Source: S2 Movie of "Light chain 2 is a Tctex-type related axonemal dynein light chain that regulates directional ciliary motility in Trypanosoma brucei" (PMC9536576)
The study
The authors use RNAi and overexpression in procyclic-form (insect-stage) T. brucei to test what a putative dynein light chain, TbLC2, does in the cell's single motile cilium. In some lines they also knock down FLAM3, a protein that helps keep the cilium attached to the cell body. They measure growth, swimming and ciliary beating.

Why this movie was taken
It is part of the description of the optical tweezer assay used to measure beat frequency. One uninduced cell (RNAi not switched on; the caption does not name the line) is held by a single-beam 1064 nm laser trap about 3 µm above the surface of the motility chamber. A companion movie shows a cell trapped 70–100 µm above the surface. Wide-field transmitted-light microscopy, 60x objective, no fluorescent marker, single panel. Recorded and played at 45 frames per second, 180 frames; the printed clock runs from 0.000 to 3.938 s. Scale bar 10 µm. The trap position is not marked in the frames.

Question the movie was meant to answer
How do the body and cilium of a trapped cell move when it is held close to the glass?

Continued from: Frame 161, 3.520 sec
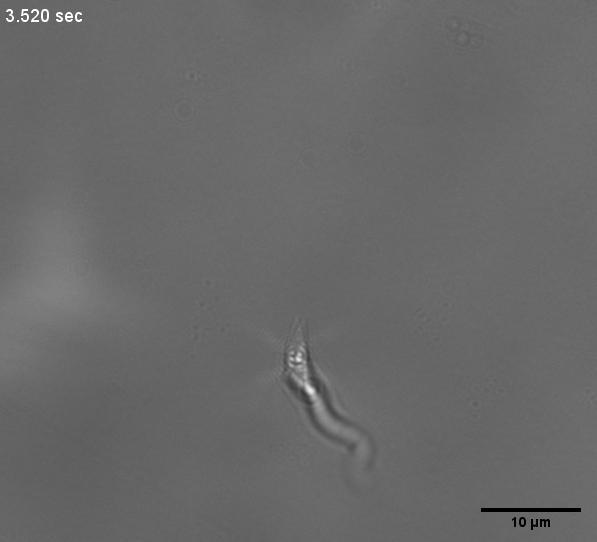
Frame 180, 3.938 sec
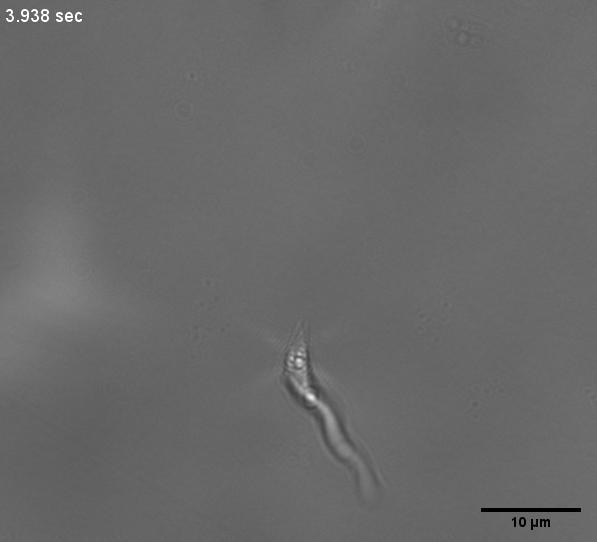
The cilium keeps its forward beat to the end of the movie, and the trap still holds the posterior. One hook bend lies about 7 µm beyond the refractile narrowing at 3.696 s, 6 µm at 3.718 s and 4 µm at 3.740 s, so it travels tip to base; the same path repeats in each following cycle, every 88 ms or about 11 Hz. The longer cycle that ended near 3.52 s was therefore not the start of lasting slowing.

The narrowing drifts gradually forward by 0.6–0.8 µm and the posterior tip follows slightly, with little turning. The beat may be pulling the body a little against the trap, although a tilt would look similar.

Over these cycles the anterior's sideways swing shrinks gradually and its distal part comes into better focus, ending at 3.938 s in a straighter form with shallower curves. Because the rhythm does not change, a slowly turning beat plane is more likely than a failing beat, though a drop in amplitude is possible. The cell ends still beating, with its posterior curved to the same side as at 0.000 s, and no pinning to the glass is visible.

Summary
The cilium of this procyclic trypanosome beats forward throughout the movie (0.000–3.938 s) while the trap holds the cell's posterior. Axonemal dyneins presumably slide the doublets to form the bends. Because the cilium is attached along most of the body, the slender anterior bends with it. From the first frames onward, bends travel tip to base, and no reversal appears. The beat repeats about every 88 ms: nearer 12 Hz in the first second, about 10 Hz from roughly 2.2 to 2.8 s, and near 11 Hz again at the end. The thicker posterior barely flexes, so bends flatten there and rock the body, clearest at 2.97–3.52 s.

Slower changes accompany the beat. The body probably rolls about its long axis: its convex flank switches sides near 1.63 s and back near 2.88 s, and around each switch the bends swing deeply into the focal plane (about 1.8 and 3.0 s). Between these times the stroke shows mainly as loops or a rounded, out-of-focus tip. The body also slides and tilts. The refractile narrowing creeps from 3.6 to about 6 µm ahead of the likely trap site by 1.8 s, then returns to about 3.5 µm by 2.5 s, as the posterior taper emerges behind it.

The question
Held near the glass, the cell lies across the beam, its posterior fixed and its anterior free to beat. Each tip-to-base bend rocks the body: the narrowing swings 0.5–0.8 µm while the posterior end often moves slightly the other way (3.036–3.102, 3.278–3.322 and 3.410–3.432 s). More slowly, the body rolls, tilts and slides along its length, but its heading turns by only about 30°. In the companion movie, the cell held 70–100 µm up stands nearly end-on along the beam and sweeps round about twice in the same time. The nearby glass probably keeps this cell from standing up and turning like that, although one cell at each height cannot prove it.

A fixed, fringed flare over the posterior bright spots, at the same place in the field where the companion cell is pinned, supports a trap there. In other work, trapped trypanosomes are also held mainly at the posterior, near the kinetoplast (PMC4180810). Height and glass contact cannot be seen.

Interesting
1. The depth of the visible bends changes about fivefold while the rhythm hardly changes, and the deep phases coincide with the posterior's curve being edge-on. A rolling body with its beat plane roughly across its own curve would explain both. I am fairly sure of the coincidence, and moderately sure of the roll; one view cannot show whether it keeps turning one way or rocks back. Fast multi-plane imaging would settle this, and would also show whether the tighter hooks on one side (3.322–3.454 s) are real or projected.

2. The body advances about 2.5 µm through the likely trap site and then moves back as far, although the beat stays tip to base. Ciliary thrust could drive the advance and trap alignment the return, while tilt may mimic part of both. I am confident of the shift in projection, moderately confident that real sliding contributes. Varying laser power and height while tracking the cell in three dimensions would test this.

3. The beat stays at 10–12 Hz, below the 15–20 Hz reported elsewhere (PMC6737910). Wall drag alone is a doubtful cause, because the anterior of the companion cell, far from the glass, swings more slowly still, at about 6 Hz. Trap load, handling or variation between cells could matter. The rate is secure, the cause is not. Measuring the same cells at several heights and laser powers would help.

